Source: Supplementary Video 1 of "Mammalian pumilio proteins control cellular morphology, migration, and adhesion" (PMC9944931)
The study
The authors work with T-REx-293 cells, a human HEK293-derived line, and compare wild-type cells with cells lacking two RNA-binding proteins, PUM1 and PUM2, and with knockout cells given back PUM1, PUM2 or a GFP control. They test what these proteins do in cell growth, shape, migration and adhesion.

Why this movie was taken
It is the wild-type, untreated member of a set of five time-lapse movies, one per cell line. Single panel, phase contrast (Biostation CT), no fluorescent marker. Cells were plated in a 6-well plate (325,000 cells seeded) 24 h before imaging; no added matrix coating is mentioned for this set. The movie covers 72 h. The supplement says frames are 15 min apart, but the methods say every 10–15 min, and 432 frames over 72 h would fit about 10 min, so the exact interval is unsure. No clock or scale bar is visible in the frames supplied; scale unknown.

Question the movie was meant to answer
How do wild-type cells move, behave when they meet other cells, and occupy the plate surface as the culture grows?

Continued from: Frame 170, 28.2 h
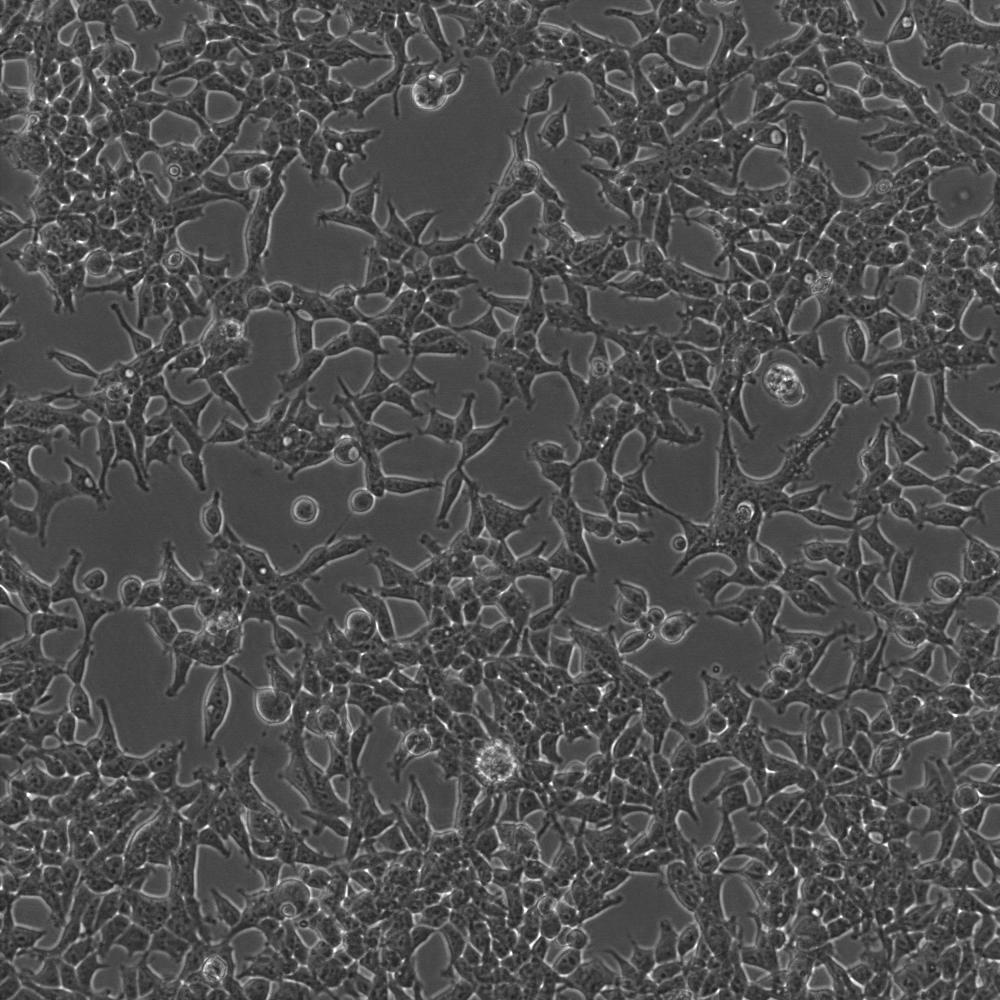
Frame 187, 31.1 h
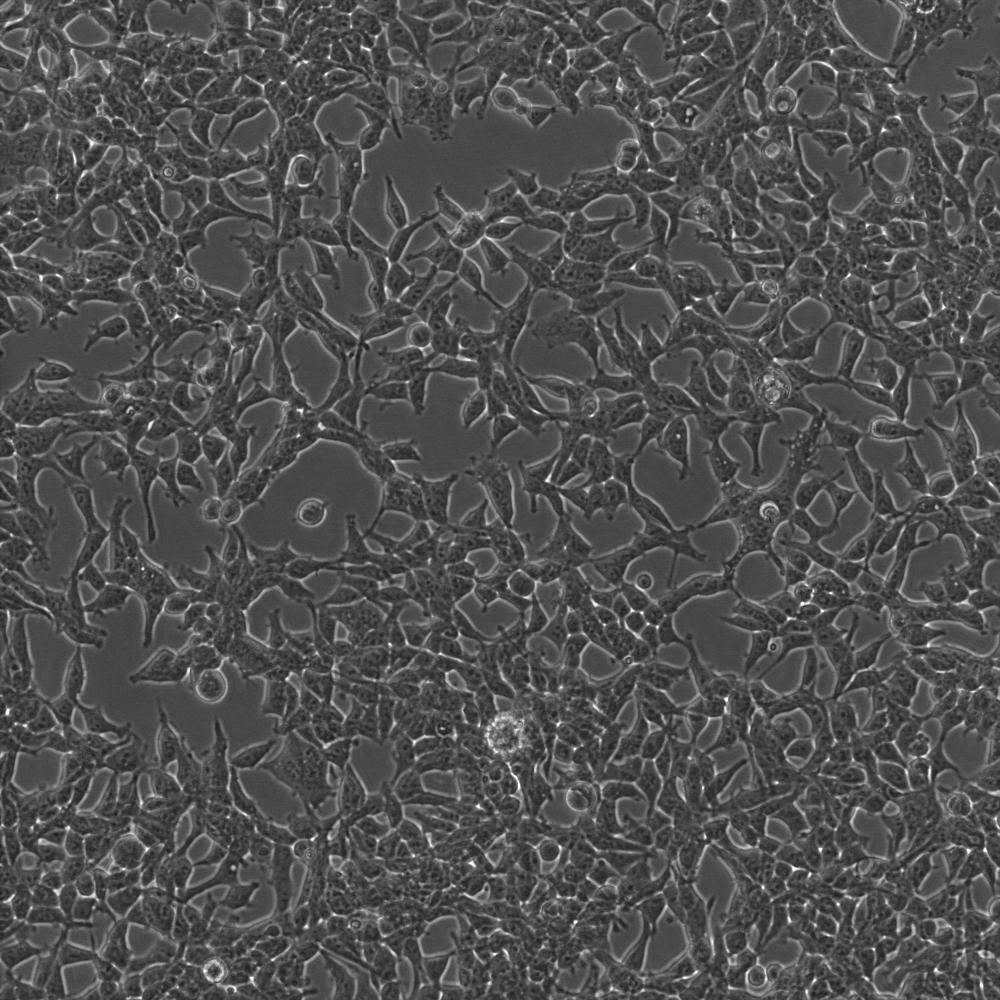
The wild-type cells are turning the remaining plate into smaller pockets, rebuilding some links while others fail. Spindle-shaped cells reconnect the left-hand group to the lower sheet by about 28.7 h. From about 29.2 h, a chain arches above the isolated round cell, so the bridge loss at 28.2 h was only local. That round cell stays put without spreading; it may be poorly adherent or dying. In the upper plate, the slender chain dividing the open area parts by about 28.4 h, probably because traction exceeds its junctions, and two pockets become one.

Beside the granular body, neighbouring cells progressively subdivide and narrow the cleft, again favouring repair by crawling, with division possibly helping.

Two giants complete the rounding cycle. The one bordering the upper pocket is lobed at about 28.6 h, begins spreading by 29.4 h and is flat by about 30 h. The one at the sheet's edge stays a smooth sphere until 30.1 h, is lobed at 30.2–30.4 h and by 30.6 h has flattened as a band linking the left-hand group to the sheet, without clearly separated daughters. Slow mitosis with furrows that regress would explain this. The rounded cell nearby at 31.1 h is a different one, a neighbouring spindle cell that has just rounded up.

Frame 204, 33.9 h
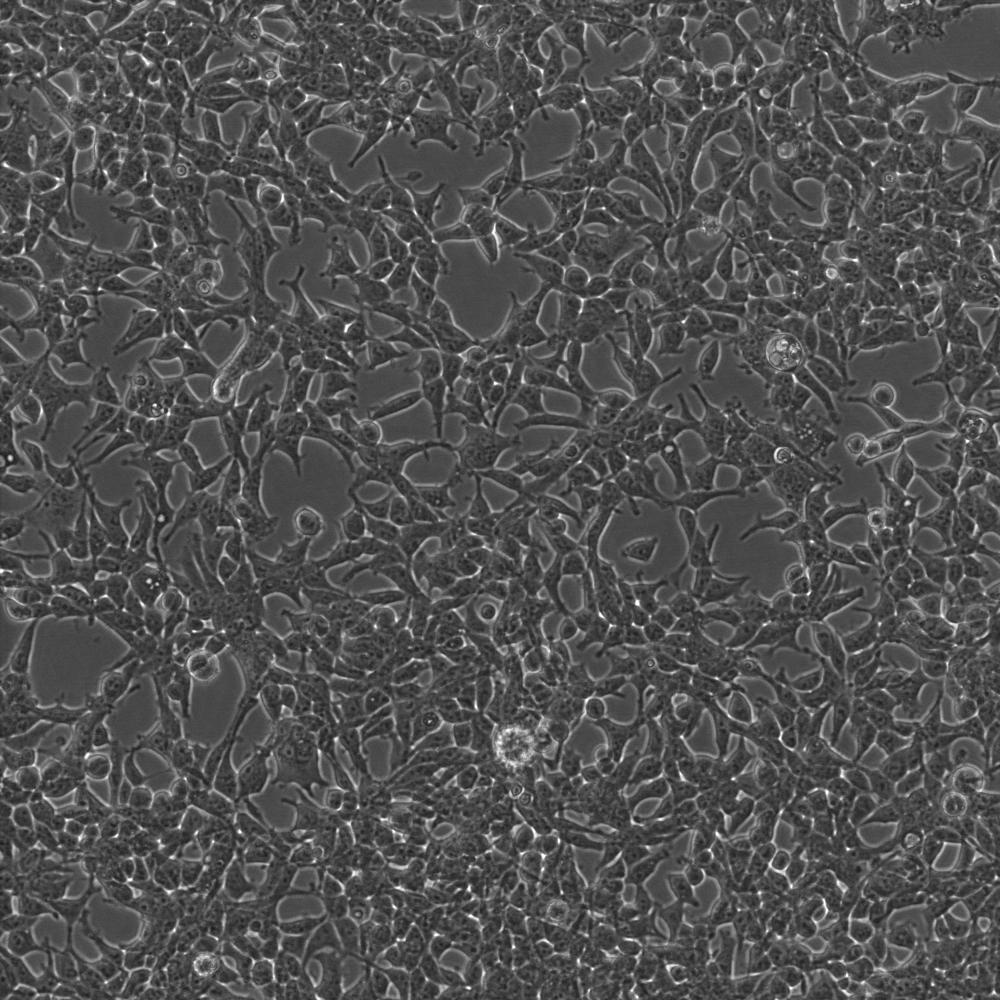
The wild-type network keeps filling some gaps while traction opens others, so net coverage rises only slowly. Right of centre, the broad granular cell carrying the bright inclusion reaches down to a small-cell group at 31.6 h, then its arm thins and has withdrawn by about 32.2 h, and the pocket beside it widens. A stellate cell spanning that gap loses its link to the giant by 32.9 h. By 33.9 h cells have rebuilt a column across the opening, and one cell reaches from it into the pocket as a finger, still attached at its base.

The upper pocket shrinks while a new one opens just below it from about 32.4 h. At the lower left, elongated cells cross the large opening and split it by 32.9–33.4 h.

The former spindle cell at the sheet's edge, rounded since about 31.1 h, stays round throughout. Nearly three hours of rounding suggests a slow mitosis or poor health rather than a quick division. The lone round cell gains contact with a neighbour's protrusion by about 32 h, briefly becomes angular at 33.6 h and is round again by 33.9 h, so its grip is improving but not yet stable.

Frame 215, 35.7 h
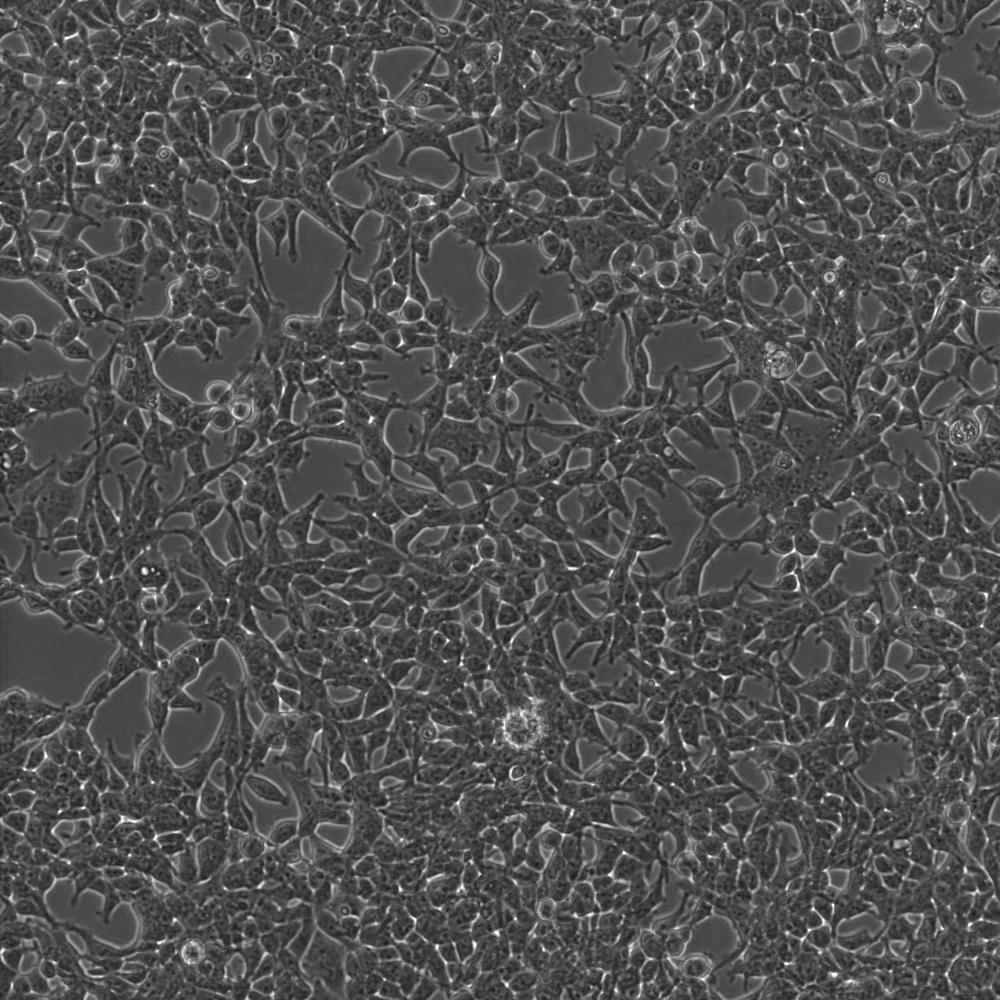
The wild-type cells are regaining contacts in the crowded regions while traction still tears open weaker stretches. Right of centre, the finger-like cell reaching into the pocket comes free of the column at about 34.7–34.9 h, then by 35.1–35.4 h links up across the opening and breaks it into smaller spaces, so its isolation lasts well under an hour. The broad granular giant spreads again from about 34.7 h, re-engaging its neighbours as small cells fill the space on its right. Elsewhere, the upper pocket is subdivided and a thin cell bridges the one below, but the space to that one's left widens and the lower-left opening now reaches the field's edge.

The cell rounded at the sheet's edge since 31.1 h breaks into several lobes at 34.7–34.9 h, looks more unified by 35.1 h and flattens by 35.7 h, so death is unlikely and delayed mitotic exit with incomplete cleavage fits better. A broad flat neighbour runs the same course faster: it rounds by 34.6 h, is two-lobed at 35.2 h and is spread again by 35.6 h. The lone round cell also takes hold, lengthening into a spindle by 34.2 h and spreading at the pocket's border by 35.7 h.

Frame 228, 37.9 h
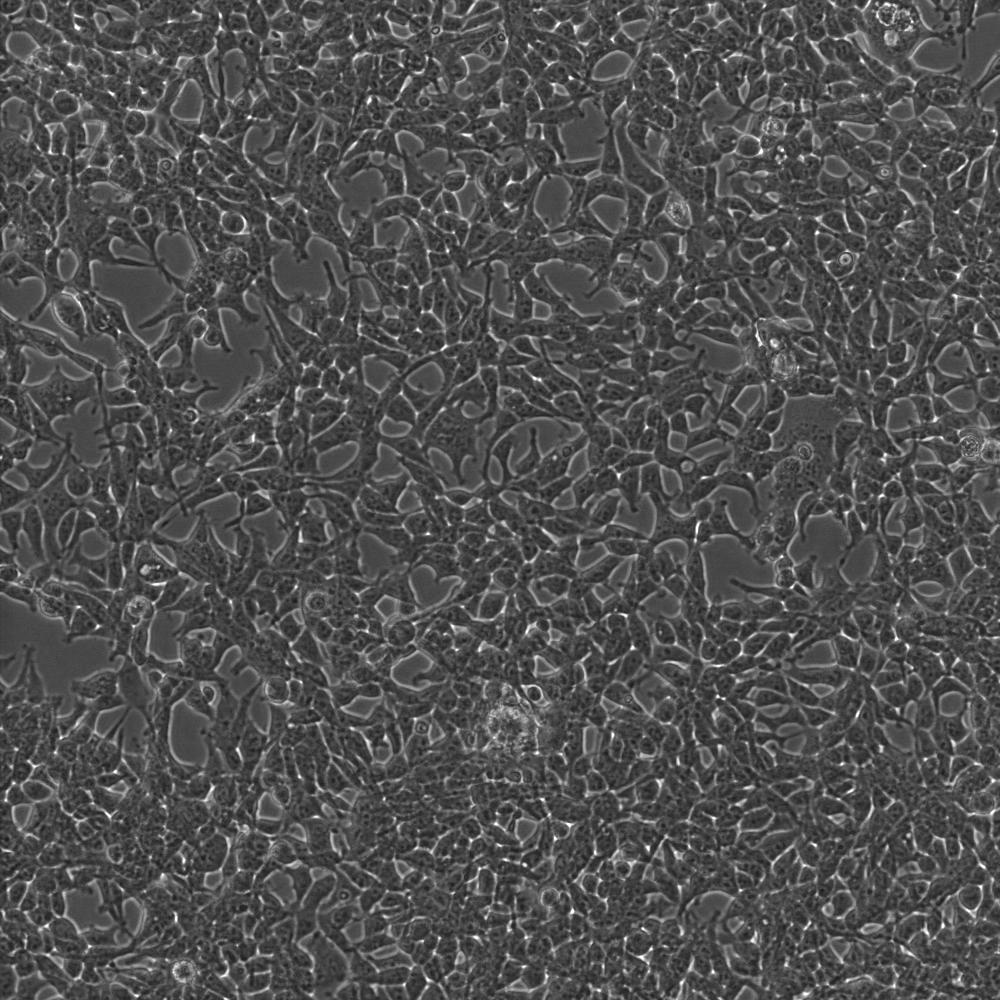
The wild-type cells now close gaps faster than they open them, so the culture is shifting from a linked network toward a nearly continuous, porous sheet. The two wide openings in the upper centre were spanned at 35.7 h only by thin spindle cells; bodies and protrusions cross them until small, multisided pockets remain. Crawling edges that rebuild contacts probably do most of this. Several rounded cells nearby give way to flatter ones, consistent with respreading after division, though I cannot follow daughters. The lower-left opening narrows only modestly, while space widens toward the upper left, so traction still breaks weak stretches.

The granular giant extends a smooth, thin margin on its upper side from about 36.1 h as pockets open beneath it by 37.9 h. This looks like a shift in its spreading direction rather than retraction; its round inclusion stays with it. The granular body in the lower sheet turns irregular and fainter by 37.6–37.9 h, perhaps dispersing or being overgrown, though a focus change could contribute.

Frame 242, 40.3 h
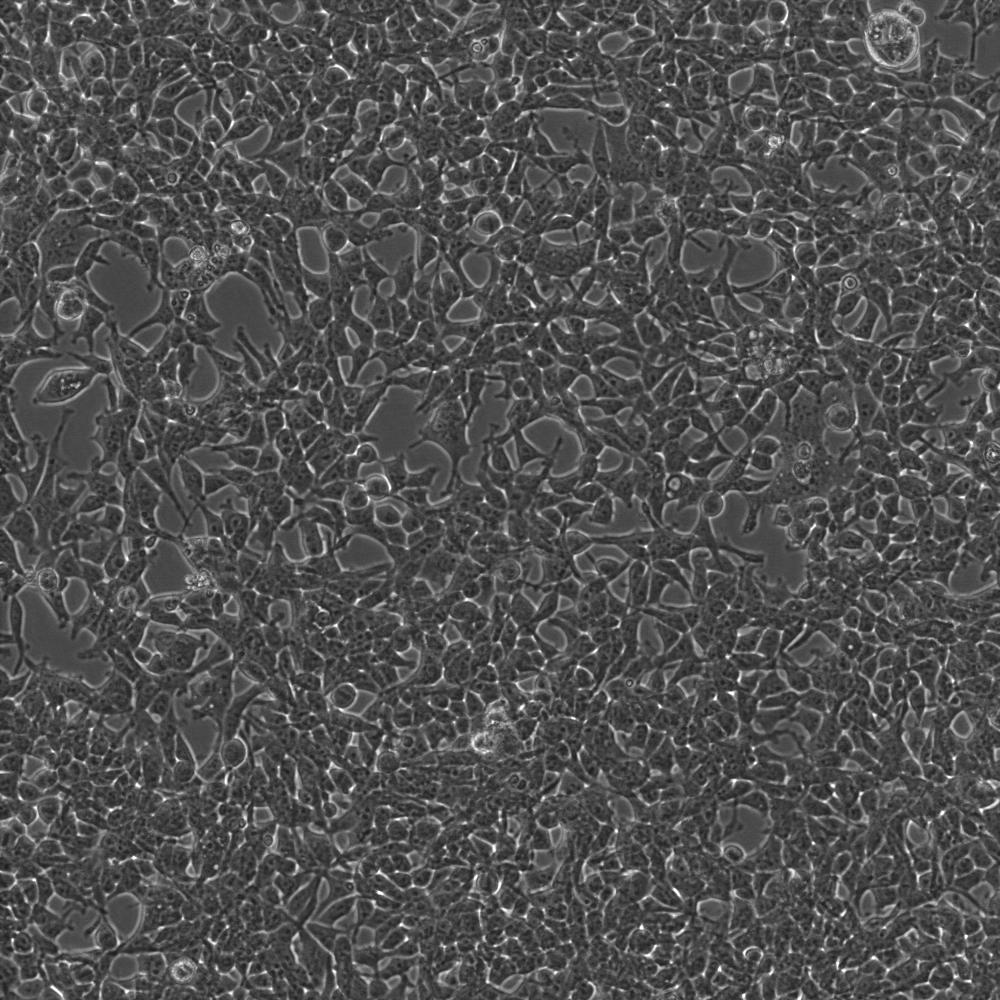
The wild-type sheet is tightening where cells are crowded but still tearing in its sparser parts, so the net closing I described at 37.9 h is uneven. Left of the granular body, several small pockets shrink and seal by about 39.9–40.3 h, probably as neighbours crawl inward and re-form junctions. Just above, traction opens a broad gap beside a granular cell from about 38.8 h and it persists. At the left edge, neighbours pull apart, leaving a spindle-shaped cell with bright inclusions across a widening space, while cells at the field's edge narrow the opening below it.

Two bright granular clusters become conspicuous on the left from about 38.3–39 h, probably dying, fragmenting cells, so some loss now accompanies growth. The older granular body becomes smaller and irregular, supporting dispersal or overgrowth.

At the upper right, a vacuole-bearing giant cell appears to round into a smooth sphere by about 39.9 h. This resembles earlier giant-cell roundings, although its vacuoles make stress an alternative to mitosis.

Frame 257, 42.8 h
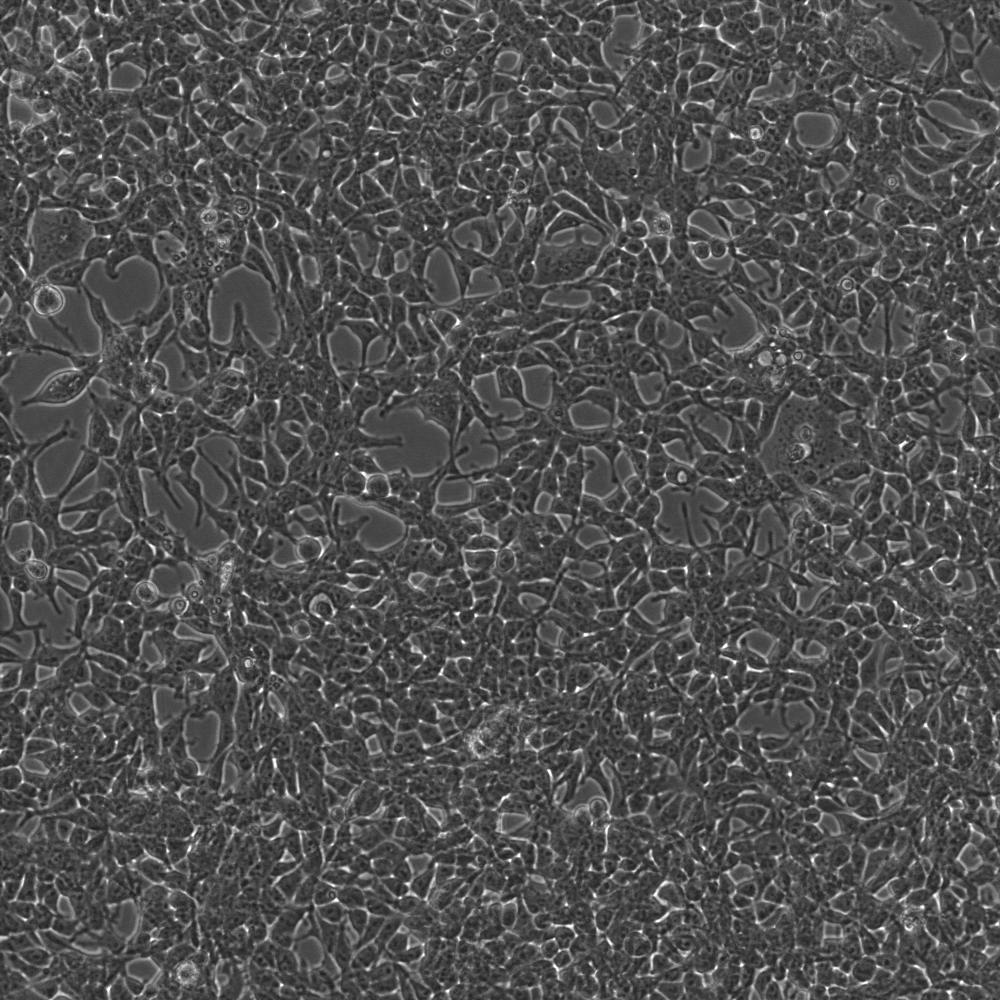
The wild-type cells are now closing openings mainly by sending slender cells and protrusions into them, but traction still enlarges weak spots. At the left, a gap widens by 41.1 h, then several finger-like cells reach into it from 41.4 h. In the larger opening above, a single finger grows from the lower border by 41.4 h but has not crossed by 42.8 h. Such slow bridging probably reflects actin-driven extension needing an opposite contact to stabilise it. Below the inclusion-bearing giant on the right, cells divide its pocket into smaller spaces; another gap opens beside the vesicle-rich cluster nearby.

The upper-right vacuole-bearing giant stays a sphere until about 41.4 h, breaks into several lobes at 41.6 h, is more unified but still rounded at 41.9 h, then flattens by 42.4–42.8 h without clearly separated daughters. This repeats the sphere, lobing and respreading seen in the other giants, which favours attempted division over the stress or death its vacuoles might have suggested, though nuclei are unseen.

The upper left-hand granular cluster separates into scattered round bodies, supporting fragmentation of dying cells.

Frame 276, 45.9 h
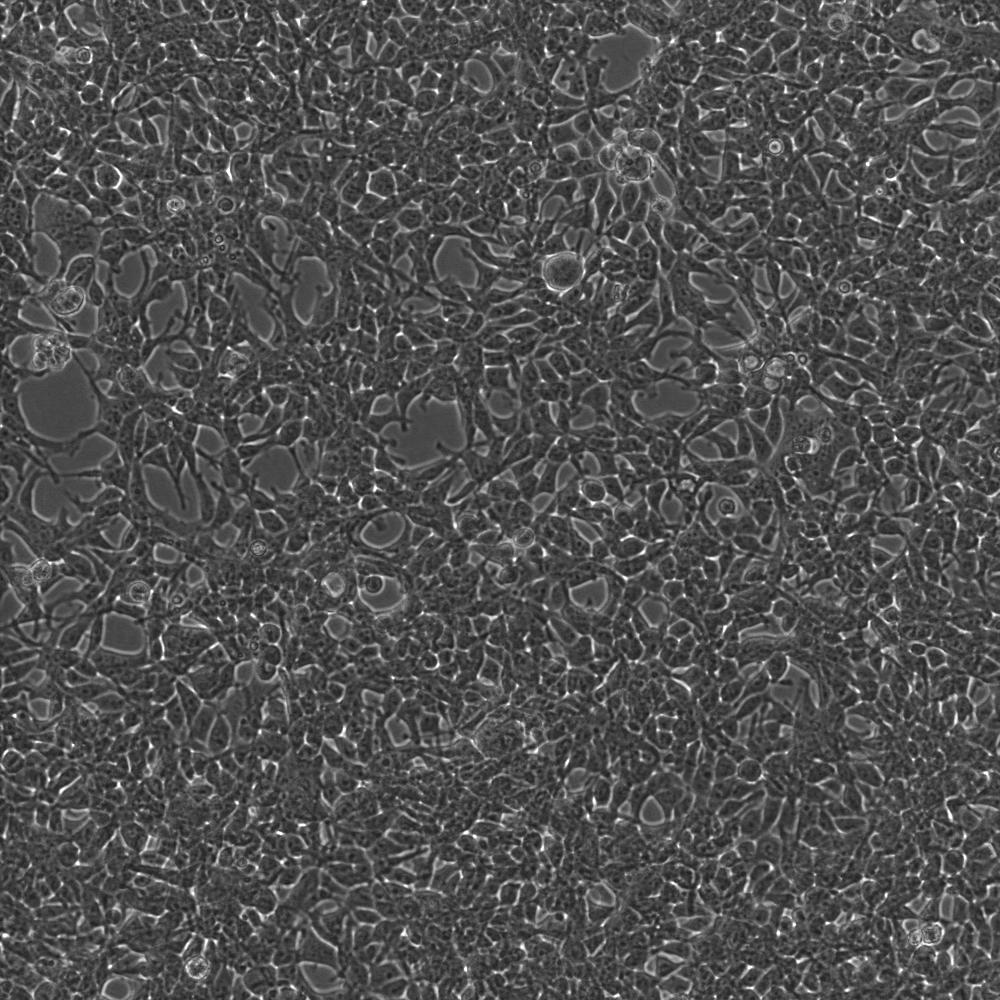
The wild-type sheet keeps sealing many openings while a few enlarge, and several large cells lose their flat shape almost together. Below the left-hand gaps, thin, broad cells spread over the lower sheet's pockets by about 44.9 h, and the finger noted at 42.8 h now has cells dividing its opening in two. Yet the opening near the top widens, and another appears around a round body just below the centre by 44.9 h, so traction still beats some junctions.

In the upper centre, a broad flat cell contracts by about 45.4 h into a smooth sphere; a nearby lobed cluster, conspicuous from 44.9 h, probably came from a similar cell. Both fit the earlier giant-cell roundings, with fate unknown. The inclusion-bearing spindle cell at the left stays spread until 44.9 h, is a smooth sphere at 45.3–45.6 h and is divided into several lobes by 45.9 h. Smooth rounding before lobing again fits attempted division better than blebbing death, though its outcome is not yet visible.

The old granular body flattens and fades further, so overgrowth or dispersal remains likely.

